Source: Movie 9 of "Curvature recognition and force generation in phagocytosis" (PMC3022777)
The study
The authors feed living budding yeast (a Saccharomyces cerevisiae mutant, strain TH2-1B) to living Dictyostelium discoideum cells and film fluorescent proteins of the actin system, to learn how a phagocyte handles particles of complex shape.

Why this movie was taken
Most movies in the paper show uptake attempts. This one looks at the other end of the phagocytic pathway, exocytosis of what remains of an ingested yeast, with two markers also used to film uptake. Cells express GFP-MyoB (green; myosin-IB, a single-headed, membrane-binding motor) and mRFP-ArpC1 (red; marks the Arp2/3 complex, which nucleates branched actin); overlap looks yellow to orange. The cells are transformants of strain AX2-214, filmed by confocal microscopy under a thin agarose layer. Single panel, fluorescence only in the frames seen; the yeast itself is not labelled. Frames are 1 s apart (178 frames); no clock is printed. Scale bar 10 µm.

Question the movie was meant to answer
Where are MyoB and the Arp2/3 complex, and does their distribution change, around the time of exocytosis?

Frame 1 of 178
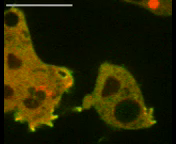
Dictyostelium cells feed by wrapping an actin-rich cup around a particle, sealing it into a phagosome, digesting it for tens of minutes, and finally fusing the spent vacuole with the plasma membrane to expel the residue. From other work, Arp2/3 builds branched actin at cups and leading edges, MyoB links membrane to that actin, and late endosomes regain an actin coat before exocytosis. This movie asks whether either protein gathers at the vacuole or release site, before or after it opens.

At the start, both proteins are mostly cytosolic, and they concentrate together in short spiky protrusions, where the cells are probably extending their edges. MyoB also lines parts of the membrane beyond the ArpC1-rich zones, as at the rounded lobe of the larger cell, where ArpC1 forms a patch just inside. That cell also has ArpC1-rich patches beside a lobed, marker-poor compartment, possibly actin on endosomes.

The smaller cell holds a round, marker-excluding vacuole about 4 µm across, the size of a yeast and a plausible candidate for release, though its content is unlabelled. It lies close to the plasma membrane and has at most a faint ArpC1 rim, with no strong coat of either marker. The dimmer compartment nearby is probably the nucleus. No vacuole is visibly open to the outside yet.

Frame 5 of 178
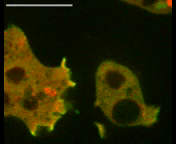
Both cells are remodelling their edges, and neither marker has yet been recruited strongly to the candidate vacuole. The smaller cell has polarised. It withdraws the bulb facing its neighbour through a thin tail, while on the opposite side its spikes merge into a broad lobe. MyoB lines the lobe's outer margin and ArpC1 spots sit near its base, probably because Arp2/3 is building branched actin there while MyoB works at the membrane. The vacuole looks narrower for one frame (frame 4), but the probable nucleus does too, so focus probably slipped; otherwise it keeps its size and its faint ArpC1 rim, with no matching MyoB rim. Its nearness to the new lobe could make ordinary cortical actin look like a coat.

In the larger cell, a MyoB-edged small vacuole in the rounded lobe shrinks and disappears, and a patch of both markers briefly takes its place. The round vacuole in its upper arm also shrinks, then disappears without a visible coat. Either could be discharge, including contractile-vacuole emptying, but movement out of the focal plane would look the same.

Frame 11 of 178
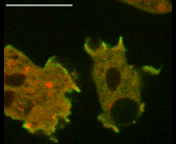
The smaller cell is reversing its polarity, which leaves its intact vacuole at what is becoming the rear. The lobe beside the vacuole shrinks to a small tab. At the opposite end, isolated patches rich in both markers appear within 1–3 s, then join the body as a pronged front with MyoB along its margins. The patches were probably parts of protrusions whose connections lay outside the optical section; a separate fragment near the vacuole becomes continuous with the body in the same way. The probable nucleus elongates with the cell.

The vacuole keeps its size, with almost no cytoplasm between its outer side and the plasma membrane. Its ArpC1 rim is clearer on the cytoplasmic side, without matching MyoB, suggesting an Arp2/3 coat independent of this motor. A small spot of both markers on the thin side could be local cortical actin; no opening is visible.

In the larger cell, a spike broadens into a MyoB-edged sheet while the upper arm retracts. Its internal ArpC1 patches come and go, without obvious MyoB enrichment.

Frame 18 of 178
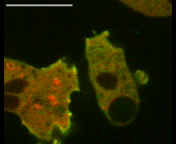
The smaller cell holds its new polarity for now, with the intact vacuole carried at the rear. The old tab beside it retracts within about 5 s, and the tail becomes a smooth cap around the vacuole. At the front, a MyoB-edged prong curls into a loop around a marker-free space, which narrows to a slit and then closes. This could be a small macropinocytic cup, or merging lamellae that trapped fluid.

The vacuole stays about 4 µm wide and keeps a thin ArpC1 rim on its cytoplasmic side, still without clear MyoB. Along the rear, the cytoplasm is too thin to separate vacuole coat from cell cortex. Nothing has opened.

In the larger cell, a vacuole nearly 2 µm wide becomes distinct, gains nearby ArpC1 spots, then shrinks and disappears over the last 2–3 s. Contractile-vacuole discharge or movement out of focus could explain this. Elsewhere, ArpC1 forms a tiny ring without matching MyoB, supporting the idea that some internal patches are actin coats on endosomes.

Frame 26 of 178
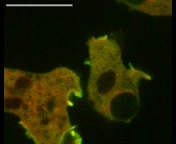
The smaller cell is now protruding from its flank as well as its front. The round, MyoB-edged patch beside it draws out into a pointed projection and joins the body within about 5 s, supporting the view that its connection lay outside the optical section. Both markers mark its tip, while the original front pulls back slightly.

The vacuole remains closed and about 4 µm wide, with a thin ArpC1 rim where it faces the cytoplasm and no matching MyoB. A fine spike beside it lasts only 2–3 s, and a small spot where it meets the rear membrane is probably cortical; neither marks a release site.

In the larger cell, the internal ArpC1 patches largely disappear within about 4 s, leaving small spots, either because endosomal actin disassembles or because the endosomes leave focus. At its edge, two MyoB-rich lips, the lower also ArpC1-rich, narrow the mouth of a notch, possibly a macropinocytic cup that has not sealed.

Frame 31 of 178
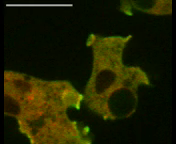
The larger cell closes the notch at its edge, much as a macropinocytic cup would. Its two lips, rich in MyoB with ArpC1 in the lower one, extend and meet within about 3 s, enclosing a MyoB-lined space roughly 2 µm wide. Over the next 2 s the space fills with both markers, while the brightest signal stays at the outer edge. A sealed macropinosome should exclude cytosolic proteins, so it may have left the optical section, leaving its coat or overlying cytoplasm in view; alternatively, the lamellae simply merged. ArpC1 patches reappear beside small internal vacuoles that seem to coalesce, without matching MyoB.

The smaller cell's vacuole stays closed and about 4 µm wide. A thin ArpC1 line now also follows part of its outer side, but there it could be cell cortex. Marker-rich spots at the rear remain small and mark no opening. The flank projection broadens into a lobe, while the front becomes a MyoB-lined concave edge between two prongs.

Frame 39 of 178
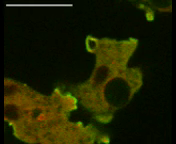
The larger cell turns its closed notch into a new protrusion. Its edge first straightens into a MyoB-rich band, with ArpC1 strongest at the lower tip, then bulges into a knobbly lobe within about 2 s. MyoB lines the lobe's margin and ArpC1 fills the zone just behind it, as expected if Arp2/3 builds branched actin while MyoB works at the membrane. The enclosed space now matches the cytoplasm and leaves no vacuole in the section, favouring merged lamellae over a macropinosome, though one could have left focus. ArpC1 reappears without matching MyoB beside a small internal vacuole.

In the smaller cell, a frontal prong curls into a loop lined by both markers around a marker-free space, again like a macropinocytic cup. The large vacuole stays closed and about 4 µm wide. Its ArpC1 rim persists mainly on the cytoplasmic side, while the line on its outer side fades, so that line was transient, whether it was vacuole coat or cortex. A MyoB-edged patch emerges at the rear near the vacuole, but looks like a protrusion rather than a release site.

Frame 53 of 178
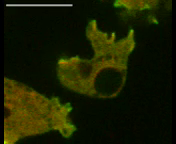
The smaller cell completes what looks like macropinocytosis. Its frontal loop, lined by both markers, narrows and by frame 44 has become a small ring inside the cytoplasm. ArpC1 on the ring strengthens over frames 46–48 while MyoB stays only faint, and both are gone by frame 51. MyoB probably leaves as the cup seals while Arp2/3-built actin lingers on the new vesicle, which then sheds its coat or leaves focus. The closure supports the cup reading.

The large vacuole remains closed and about 4 µm wide. The flank lobe and the rear patch retract, the latter confirming a protrusion rather than a release site. After a small ArpC1-rich spot appears at the rear around frames 46–48, a thin ArpC1 line lengthens along the outer side, so the rim is now nearly continuous and MyoB is weak. This could be vacuole coat or cell cortex.

The larger cell's lobe touches its neighbour for several seconds, then they separate. Its long lower protrusion shortens into MyoB-edged knobs, while the smaller cell builds a spiky edge rich in both markers on its contact side.

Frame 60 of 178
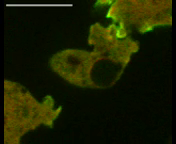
A third cell, previously only grazing the field, now pushes against the front of the smaller cell. Its dim, out-of-focus margin becomes a sharp, MyoB-rich edge within about 3 s, probably by spreading into the optical section as well as advancing. By frame 60 a bright MyoB-lined loop overlaps the smaller cell's frontal prongs. Its strong signal suggests it belongs to the newcomer, but the section cannot show whether it is a cup or a ruffle.

The smaller cell gives up its competing spiky edge: both markers fade there and the end rounds off, while a knob grows on the opposite side of the front.

Its vacuole stays closed and about 4 µm wide, but becomes slightly angular where a small marker-poor compartment lay beside it in frames 57–58. Fusion or mechanical stretching could explain this. The ArpC1 rim persists toward the cytoplasm but weakens on the outer side, so the near-continuous rim was transient. MyoB is not recruited.

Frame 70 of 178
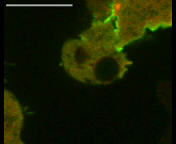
The smaller cell now has its vacuole held nearly in place at the plasma membrane and concentrates Arp2/3 at one point of that contact. The vacuole had travelled about 6.5 µm with the cell by frame 57, but has shifted less than 1 µm since. An ArpC1 spot appears by frame 63, carries some MyoB for its first 1–2 s, becomes purely ArpC1-rich and bright through 65–67, then flattens and dims by frame 70. It could be actin joining vacuole to cortex, or an ordinary cortical patch, but nothing opens.

The vacuole, still faintly rimmed by ArpC1, rounds up and narrows slightly to just under 4 µm as cytoplasm and small spikes rich in both markers fill in along its flank. Its earlier angular shape could have been stretch or fusion with the small compartment beside it; a fused vacuole would also round up. A vacuole about 1 µm wide swells beside it and is gone by frame 68, like a contractile vacuole emptying or leaving focus.

The third cell slides along the smaller cell, with MyoB strongest at their contact and along its free edge. Its lobe extends by frame 68, then retracts. The larger cell withdraws its knobs, leaving a smooth margin and fine remnants.

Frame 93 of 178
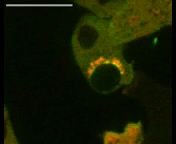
The smaller cell now puts both proteins on its large vacuole, the first strong sign that exocytosis is starting. Through frame 86 the vacuole keeps a faint ArpC1 rim, plus small spots where it meets the plasma membrane; one carries both markers at 75–78, the others are mainly ArpC1-rich. From frame 87 a cap of MyoB and ArpC1 forms on the cytoplasmic side, the two rising together within about 1 s, and peaks near 93 over about half the circumference. MyoB lies slightly closer to the vacuole membrane and ArpC1 clusters extend outward, as if Arp2/3 builds branched actin behind a membrane that has just gained MyoB. A thin, mainly MyoB rim continues round the outer side.

The vacuole narrows to about 3.2 µm at frame 89, then widens to 4.2 µm by 93, from 3.7 µm before. A shift of focal plane could contribute. The sequence resembles exocytosis recorded in other AX2-214 cells under agarose: an immobilised yeast phagosome gains GFP-MyoB over its whole membrane and expands abruptly, probably as outside fluid enters [PMC2796722]. Here too the vacuole has stayed within about 1 µm since frame 57. Fusion outside the section is therefore plausible, but no gap is visible.

Meanwhile MyoB fades at the contact with the third cell, and the flank protrusion beside the probable nucleus extends, then retracts.

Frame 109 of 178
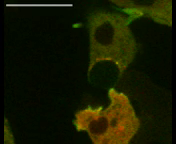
The smaller cell dismantles its MyoB/ArpC1 cap before the vacuole visibly opens, so the recruitment is a pulse of roughly 10–15 s. MyoB leaves first: its excess has halved by about frame 95, and that of ArpC1 by about 97. The cap is patchy at 98 and reduced to scattered, mainly ArpC1-rich spots by 101. From 108 a thin ArpC1 line with weaker MyoB brightens again along the cytoplasmic side, with one spot of both markers at 109, so renewed assembly is beginning.

The vacuole keeps its place and its width of about 4.2 µm while the cytoplasm beside it withdraws, leaving much of it protruding. Its outer side keeps a thin MyoB rim that is faint but still traceable all round at 109, so any opening must lie outside the section. A solid yeast residue could keep the vacuole from collapsing. The vacuole neither shrinks nor leaves the cell while the cap is present, so nothing here shows the cap pushing the contents out.

A strongly ArpC1-expressing cell moves in, and a MyoB-edged protrusion reaches the vacuole's outer side by frames 106–109, with no cup yet. The third cell pulls away, leaving MyoB-rich strands at their former contact.

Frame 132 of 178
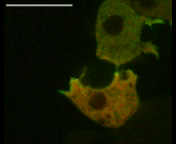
The smaller cell completes exocytosis, and the ArpC1-expressing newcomer begins to engulf the expelled body, probably a yeast residue. The vacuole's outer rim breaks between frames 110 and 112, and by 113 its wall is an open cup. By 117 this has flattened into the cell's rear edge, as expected if vacuole membrane joins the plasma membrane. A second burst of both markers builds on the wall as it opens. MyoB peaks at 114 and has largely gone by 117; ArpC1 peaks at 115–116, halves by about 118 and thins to a faint line by 132. The burst is more compact than the first cap, with about half its total ArpC1 excess. It could help expel the residue or remodel the added membrane; in other Dictyostelium vacuoles Arp2/3 and F-actin also peak at expulsion [PMC5450189].

The body itself is faintly visible in the MyoB channel, probably by its own weak emission: a round disc stays where the vacuole was as the donor's wall peels off it. From about 121 the newcomer's edge hollows into a cup around this disc. MyoB is strongest at the advancing lips and forms a thinner line along the base; the cup has not closed. One lip meets the smaller cell through a thin MyoB-containing strand.

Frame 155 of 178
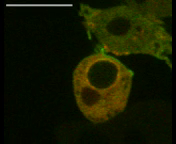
The newcomer completes engulfment, and the residue's passage from one cell to another is now convincing. Its lips, MyoB-rich at their tips, advance around the faintly visible body by frame 136. The irregular cup then tightens into a nearly closed sphere by 140 and appears sealed by 143. A bright focus of MyoB and ArpC1 marks the closure site at 143–147, then fades by 151. Branched actin and MyoB probably help bring the membranes together there, then disperse after sealing.

The phagosome is about 4.4 µm wide, close to the lost vacuole, and holds its round shape as cytoplasm fills in over the closure. That supports a solid residue having been expelled. A thin rim of both proteins lines it: MyoB stays about 20% above the cytoplasm, while ArpC1 rises from about 13% to 30% by 155. Beside the large cup, the same cell closes a small MyoB-lipped cup at 136–137; the resulting vacuole, about 1 µm wide, shrinks and is gone by 140, by discharge, fusion or loss of focus.

The smaller cell, with no large vacuole left in view, keeps ArpC1 spots along its former release edge. It spreads MyoB-edged protrusions sideways and pulls away, leaving a thin MyoB-rich link between the cells.

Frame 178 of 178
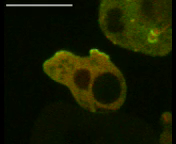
The newcomer strips the leftover actin coat from its sealed phagosome and moves on with its cargo. MyoB on the rim falls to about 10% above the cytoplasm over frames 158–161 and to the cytoplasmic level by about 162. ArpC1 fades almost in step, from 30% to about 5%, leaving patches at 163 and nothing clear by 167, about 20–25 s after sealing. The phagosome stays about 4.5 µm wide.

Two protrusions then compete in this cell: a knob at the former closure site, and a flank lobe with MyoB at its edge and ArpC1 just behind. The flank lobe wins, briefly curling around a small marker-free space at 168–170, while the knob shrinks. The phagosome ends up behind the probable nucleus.

The donor cell rounds its edge and separates by 174, keeping only small ArpC1-rich spots. A ring of both markers farther inside could be a macropinocytic cup or a cell contact.

In this one event, a MyoB/ArpC1 pulse preceded visible opening, and a second, more compact burst of both, dominated by ArpC1, accompanied opening and flattening. Whether the first pulse preceded membrane fusion remains unresolved.

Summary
A *Dictyostelium* cell expelled the contents of a spent phagosome, and a neighbour engulfed the released body, probably a yeast residue. Both MyoB and Arp2/3 concentrate at protruding edges and cup lips. Many internal vacuoles carry ArpC1 alone, probably on an actin coat.

The donor carried a closed vacuole about 4 µm wide, with a thin, variable ArpC1 rim and no matching MyoB. The vacuole moved about 6.5 µm with the cell until frame 57, then stayed within about 1 µm. From frame 87 a cap of both proteins formed on its cytoplasmic side, peaked near 93 and had broken up by 101, while the vacuole widened from about 3.7 to 4.2 µm and bulged out. Its outer rim broke at 110–112. By 113 it was an open cup, and by 117 its wall had flattened into the cell's edge, with a second burst of both markers, mainly ArpC1, that peaked at 114–116.

From about 121 the newcomer formed a MyoB-lipped cup, which appeared sealed by 143. Its phagosome carried a thin rim of both proteins, lost by about 162–167, and remained round and about 4.5 µm wide at 178.

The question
This movie answers the question partly. Distribution clearly changes. Before release, ArpC1 thinly rims the vacuole and MyoB stays at protrusions and other parts of the cell edge (frames 1, 26, 53), apart from brief spots of both where vacuole meets plasma membrane (64–65, 75–78). Both then join a transient cap (87–101), and a thin MyoB rim surrounds the outer side until it breaks. ArpC1 with weaker MyoB returns from 108, peaks as the wall opens and flattens, and has faded to a thin line by 132.

The section does not show membrane fusion, so the cap may precede it or follow an opening outside the plane. The arrested vacuole, sudden widening and MyoB arrival resemble "premature" exocytosis of immobilised phagosomes under agarose, where outside fluid probably enters as the phagosome expands [PMC2796722]. That makes fusion around 89–93 plausible, though the separating vacuole described there is not seen here. One event, without perturbation, cannot show that either protein drives expulsion.

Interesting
1. Two separate actin-related pulses. The cap (87–101) and the later burst (108–121) are separated by a clear minimum and could serve different steps, such as a response to fusion and remodelling of the added membrane. The pulses are clear, but their roles are a guess. Fast volumetric imaging with a fluid-phase dye or pH sensor would time fusion; MyoB-null cells and acute Arp2/3 inhibition would test function.

2. Residue passed between cells. A faint round disc stays in place as the donor's wall peels off it, and the neighbour closes around it (113–143). I am confident of transfer, less so that the body is a digested yeast. Yeast with a labelled, digestion-resistant wall would test it, and comparison with fresh yeast would show whether residues are preferred.

3. MyoB leaves slightly before Arp2/3. MyoB decays about 2 s ahead of ArpC1 in both donor pulses, and the small vesicle (44–49) keeps strong ArpC1 with faint MyoB. On the new phagosome the lead is small: both line the rim and fade within a few seconds of each other. This could mark a change in membrane identity, such as phosphoinositide loss, or simply slower actin turnover. Three-colour imaging with a PIP3 or PI(4,5)P2 probe would test it.

